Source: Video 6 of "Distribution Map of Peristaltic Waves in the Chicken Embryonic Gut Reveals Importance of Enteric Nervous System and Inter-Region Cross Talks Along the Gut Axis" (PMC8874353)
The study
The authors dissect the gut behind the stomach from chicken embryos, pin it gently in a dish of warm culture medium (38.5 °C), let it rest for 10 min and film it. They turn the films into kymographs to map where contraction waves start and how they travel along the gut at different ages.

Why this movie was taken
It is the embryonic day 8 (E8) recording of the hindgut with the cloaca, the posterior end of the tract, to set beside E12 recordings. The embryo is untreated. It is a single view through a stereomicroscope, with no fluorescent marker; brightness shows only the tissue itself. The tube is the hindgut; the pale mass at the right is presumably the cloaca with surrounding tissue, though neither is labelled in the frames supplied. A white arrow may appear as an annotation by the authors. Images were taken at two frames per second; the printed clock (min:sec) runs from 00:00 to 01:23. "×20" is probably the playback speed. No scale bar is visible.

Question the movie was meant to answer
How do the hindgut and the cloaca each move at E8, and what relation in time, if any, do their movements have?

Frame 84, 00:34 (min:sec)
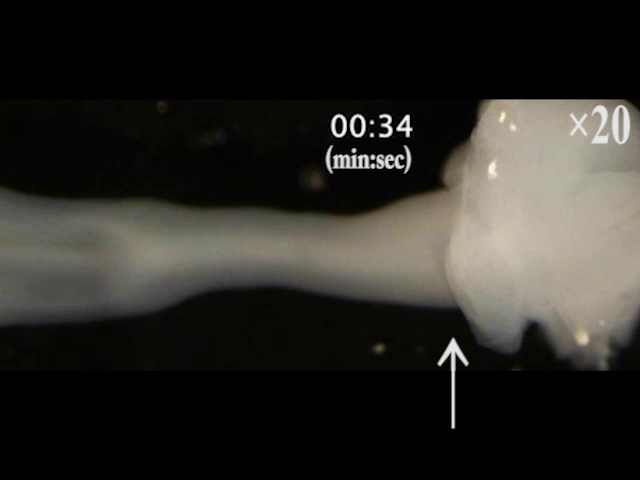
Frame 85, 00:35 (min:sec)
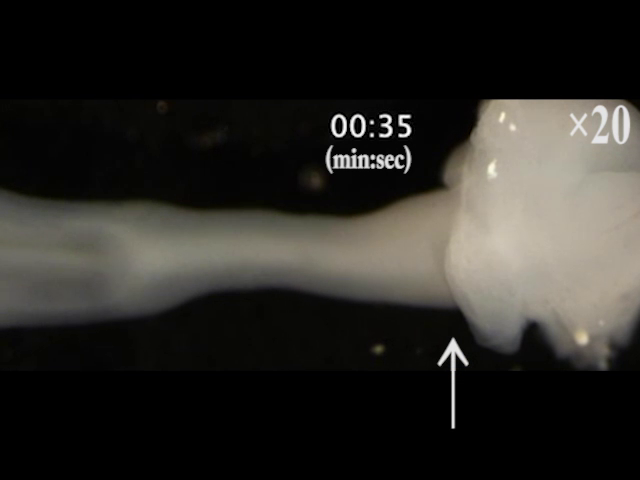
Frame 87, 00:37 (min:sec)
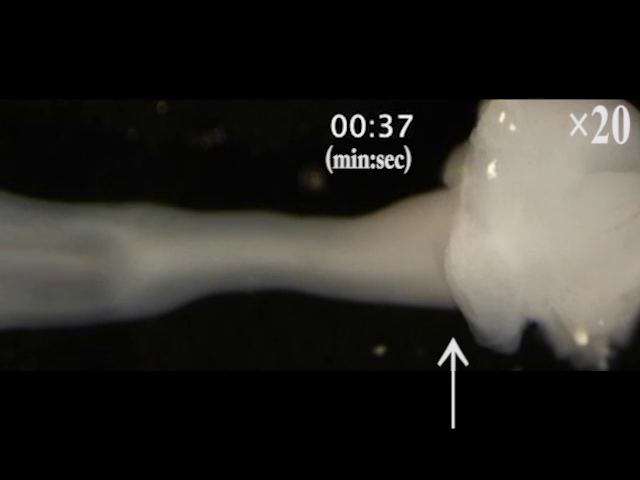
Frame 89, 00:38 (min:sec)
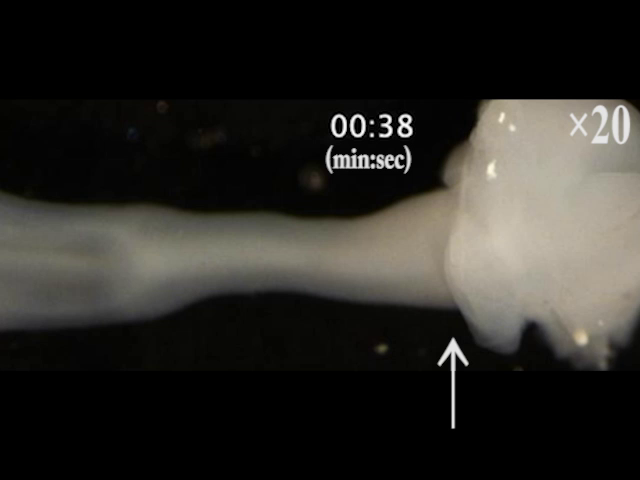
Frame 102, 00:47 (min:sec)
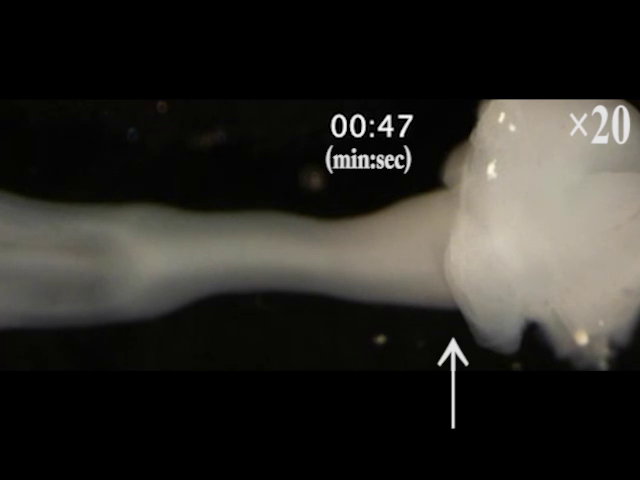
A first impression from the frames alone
The cloaca probably contracts while the hindgut wave is still far away, and stays quiet as that wave fades beside it. Seen: from about 33 s the whole hindgut swings and slides toward the cloaca while the cloacal flank and lobe shift toward the hindgut. This peaks at about 39-43 s and recovers by about 60 s. The shallow ring is then still about two tube widths from the junction. It later comes close to the cloaca and fades without a second tug. Inference: the cloaca can be activated without a wave arriving, so it may have its own rhythm at E8, or the link between wave and cloaca may not yet be built. This contrasts with the E12 coordination cited in the notes. One event in one gut cannot establish independence.

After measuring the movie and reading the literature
Young cloaca twitches out of step with hindgut
In one 8-day chicken embryo the end of the gut twitched once while the hindgut's squeezing wave was still about two tube widths away, whereas in one 12-day gut both twitches came as the wave arrived; the source paper already reports this.

What could not be tested comes first. The claim of uncoupled timing at E8 needs long films, more embryos and an E8 separation. The film gives one tug in one gut, and the paper plots three.

Within that limit the reader's observation is real. A shallow constriction travels down the narrow hindgut at about 2.5 px/s. At about 34 s, while it is still about two tube widths from the cloaca, the hindgut slides about 4 px toward the cloaca and swings about 7.5 px, and tracked parts of the cloaca shift 1-2.4 px toward the hindgut. Motion peaks at 39-43 s and relaxes slowly. A fixed background spot stays still, so drift is excluded. Plain frame differencing barely separates the tug from its background, so the result rests on tracking. No second tug follows, but the film ends about 3 s after the ring is lost, some 45 px short of the junction.

The E12 film gives the contrast: 2 of 2 tugs begin as the wave nears the cloacal end, though automatic tracking worked only for the first. In the same image region the largest frame difference falls from 3.53 before separation to 1.10 after it, over 117 s. This is a rough comparison, because the cut moved the tissue within that region.

The interpretation is partly supported. In Figure S5C, read by eye, three E8 cloacal lines lag the previous wave end by about 30, 30 and 62 s and precede the next by 46, 41 and 11 s. One of three is close to coupled, and two share a lag, so delayed coupling remains possible. The timing is seen. A rhythm of the cloaca's own, or an unbuilt link, is inferred. The converging motion cannot tell cloacal contraction from shortening of the terminal hindgut.

It is not new. The authors' arrow marks this event, and their text says E8 cloacal contractions are weaker and occur independently of hindgut waves, so that coordination is established later. Their 2023 paper shows that induced waves trigger the cloaca at E12.

One leftover is weak. The ring gained 7-8 px over its steady pace in 8 s around the tug, but 3-5 px in similar windows without a tug, and the tissue itself slid about 4 px. Passive carriage and uneven wave speed may explain it.

Verdict: correct observation, already in the source paper, low interest.

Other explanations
1. Delayed coupling: the cloaca answers the previous wave about 30 s late. For: 2 of 3 S5C lines, and an earlier band fading near x 390 in the first 8 s of the film. Against: 1 of 3 lags about 62 s; wave ends near 56, 130 and 414 s have no line 30 s later. About 0.15.
2. The active tissue is terminal hindgut longitudinal muscle, cloaca pulled passively. For: hindgut and cloaca converge by about 5.5 px. Against: an isolated E12 cloaca can contract to light, which says nothing about E8. The film cannot locate the force. About 0.1 as sole source; timing is unaffected.
3. Outside disturbance or stage drift. Against: fixed background spot, slow relaxation, opposed motions, further lines in S5C. About 0.05.
4. Editing artefact. Near-duplicate frames exist, but motion is smooth over many frames. Under 0.02.

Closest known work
PMC8874353 (source, opened): nearest; same movie, same observation, same conclusion. Left over are only the measured displacements and ring distance.
PMC10245550 (opened, passages): at E12, artificial hindgut waves trigger cloacal contractions, light-induced cloacal contractions rarely start hindgut waves, and carbenoxolone releases irregular contractions of the isolated cloaca. The parts read do not time E8 coupling.
PMC5319669 (passages only, by search words): E5-E9 motility; the one cloaca passage returned defines a hindgut segment.

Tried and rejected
Debris as a flow marker (correlation down to 0.21). Registration near the ring (poor fit). E8 frame difference in a check (its peaks are arrow on/off); redone without the arrow in a check, weak. E12 hindgut, needle and lobe templates in a check clipped at 10 px, some correlations 0.54-0.64: only the kymograph was used. E12 lower-edge tracking in the second event after 94 s. Video7 hindgut edges (threshold jumps, no cloaca). A fixed 30 s delay: not excluded, judged weaker.

